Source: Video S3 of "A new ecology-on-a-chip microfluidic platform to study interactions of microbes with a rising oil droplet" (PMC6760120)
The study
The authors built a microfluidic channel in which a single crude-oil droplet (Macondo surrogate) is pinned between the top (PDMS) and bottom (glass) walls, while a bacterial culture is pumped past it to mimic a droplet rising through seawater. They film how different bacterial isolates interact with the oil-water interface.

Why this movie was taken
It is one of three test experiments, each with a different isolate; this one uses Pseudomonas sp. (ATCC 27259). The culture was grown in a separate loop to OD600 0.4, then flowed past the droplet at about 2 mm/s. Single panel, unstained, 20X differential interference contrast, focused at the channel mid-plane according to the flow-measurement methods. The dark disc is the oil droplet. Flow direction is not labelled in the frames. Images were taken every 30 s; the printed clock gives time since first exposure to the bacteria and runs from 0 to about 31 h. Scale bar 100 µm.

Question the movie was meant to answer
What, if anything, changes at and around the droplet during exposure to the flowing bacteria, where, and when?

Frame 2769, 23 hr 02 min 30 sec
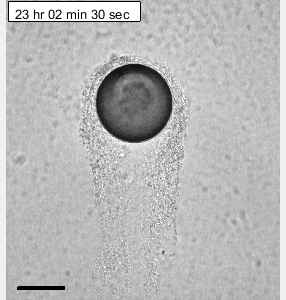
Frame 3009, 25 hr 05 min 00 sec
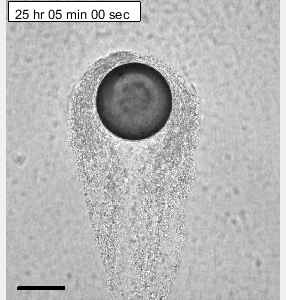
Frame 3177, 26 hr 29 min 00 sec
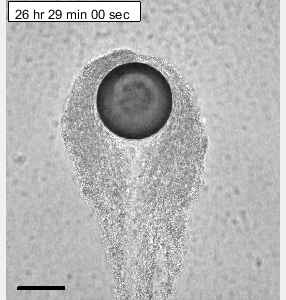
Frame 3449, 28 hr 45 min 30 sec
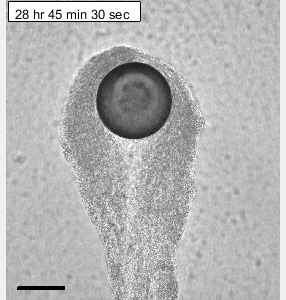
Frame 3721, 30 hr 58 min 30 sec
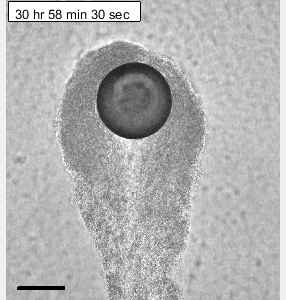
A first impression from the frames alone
The second coat converts from coarse granular to compact fine-textured material from at least two places, with sharp boundaries between the two states. At 25 h only the cap is compact. By 26.5 h compact texture extends along the cap's flank, and a separate compact patch has appeared behind the equator on the opposite flank, with loose streaked material still lying between it and the cap. By 29-31 h both flanks are compact, meeting the coarse tail at a fairly sharp edge, and the cap still ends abruptly near the leading tip. My notes describe packing, but not two disconnected starting places or near two-state behaviour. Inference: the biofilm may switch state when local density, matrix or stress passes a threshold, through compaction, jamming or matrix secretion. Two separate origins argue against simple spread of one clone from the cap. The sharp seam near the upstream tip may follow the streamline dividing flow to the two sides.

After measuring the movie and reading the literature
Regrown bacterial coat darkens separately on each side
On one oil droplet re-coated by Pseudomonas after a day of flow, the new coat turned dark and fine-grained in a small upstream cap and separately on each side; the change was gradual and looks mainly like local thickening, though darkness alone does not fully account for it.

This concerns one droplet in one movie. The tests that would settle cause (stains, depth, rheology, two-colour cells) cannot be run here, and one test I could run went partly against my preferred reading: darkness alone does not fix texture.

After the first Pseudomonas coat disperses, a second grows from about 22 h. The reader saw it turn from coarse to compact from at least two places, with sharp borders and near two-state behaviour. The change and the separate starts are real. Two-state behaviour is not shown.

Both flanks lose about half their grain between 23 and 31 h while darkening by about 40-50 grey levels. A corrected connectivity test over seven darkness-gated threshold pairs finds left and right joined in 1 of 626 frame tests. The right flank stays apart from the cap in all but that frame, and the left flank also begins detached from the cap in 7 of 7 pairs. Against this, a looser texture-only cut-off joins left and right in 24 of 95 frames late in the movie, and which place starts first depends on the threshold. A step at the leading tip separates the compact cap from a coarse strip and stays within about 2 degrees of the upstream pole from 25.5 h.

Texture forms a single broad hump at most times, with a low second shoulder only at the end. Only the outer left border with the tail is fairly sharp; the right is gradual. Darkening and loss of grain share a map, darkening leading by about 42 min. This favours gradual local thickening. Yet at equal grey the flanks end finer than the tail (18.4 against 23.4) and finer than they were earlier (25.1), and the first coat was coarse at similar grey. The droplet's halo or mixing of neighbouring pixels may contribute; a change in packing or matrix is not excluded. Rising frame-to-frame similarity does not prove stiffening, since the tail rises and the coarse first coat reached similar values.

Artefact is unlikely as the whole cause: background contrast is stable and Fig. 4f shows the same pattern. The two other movies, of other species, do not show the conversion; Marinobacter does grow two lobes parted at the leading tip. That flow divides the supply there is inference.

The source says the film 'grew back denser and stiffer'. The nearest other paper, PMC7062730, reports a denser re-formed matrix and a cycle validated in five further duplicates. What remains new is modest: separate starts and a lasting upstream seam. Their cause is untested.

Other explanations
1. Change of material state beyond thickening (packing, jamming, matrix). FOR: matched-grey difference between flank and tail and over time; flank frame-to-frame correlation rises between frames 3179 and 3697 (0.13 to 0.57 left, 0.22 to 0.62 right). AGAINST: the tail rises too (0.11 to 0.34); the coarse first coat reached 0.49 and 0.60; background and codec confounds; no clear two-peak distribution. About 20%.
2. Spread of one clone or front from the cap. FOR: cap darkens first in most threshold pairs; cap and left flank merge later. AGAINST: cap and right flank joined in 1 frame test only, and the left flank also starts detached in 7 of 7 pairs. Clonal origin itself is untested. About 5% as sole cause.
3. Focus, layer overlap or compression artefact. FOR: the coat may exceed the 5 µm depth of field; file is compressed. AGAINST: background contrast 10.7-11.4; same pattern in Fig. 4f. About 7% as sole cause.
4. Compact slabs sliding from cap to flank. AGAINST: best displacement 0 or 1 px in all flank windows, but fast motion would decorrelate within 3.5 min, so not excluded. About 3%.

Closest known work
Nearest: PMC7062730 (opened in part), same group, same strain P62: dispersal at 21 h 33 min and reformation at 30 h 53 min; the re-formed matrix is 'denser and cell concentration is higher'; processes and time scales validated in five additional duplicates. Its figures and movies could not be viewed. PMC6760120 (opened; source): regrown film 'denser and stiffer'. Left as new: only the separate starts on cap and flanks, and the lasting seam at the leading tip, in one droplet. PMC9605341, PMC9380405, PMC4904103: listing openings only, not opened; biofilm architecture or streamers, not on this question.

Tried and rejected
My '55 of 56 never joined' count was wrong in method (only one patch was tested for joining); rerun over all frames and patches in a check. First texture map saturated, redone. First bimodality test leaked into the clock box, redone. Cap texture and correlation are inflated by the droplet rim, so not used. The earlier first-coat correlation of 0.62-0.71 came from a shorter window; the longer window gives up to 0.49-0.60. Rising correlation not accepted as stiffening: tail rises too.

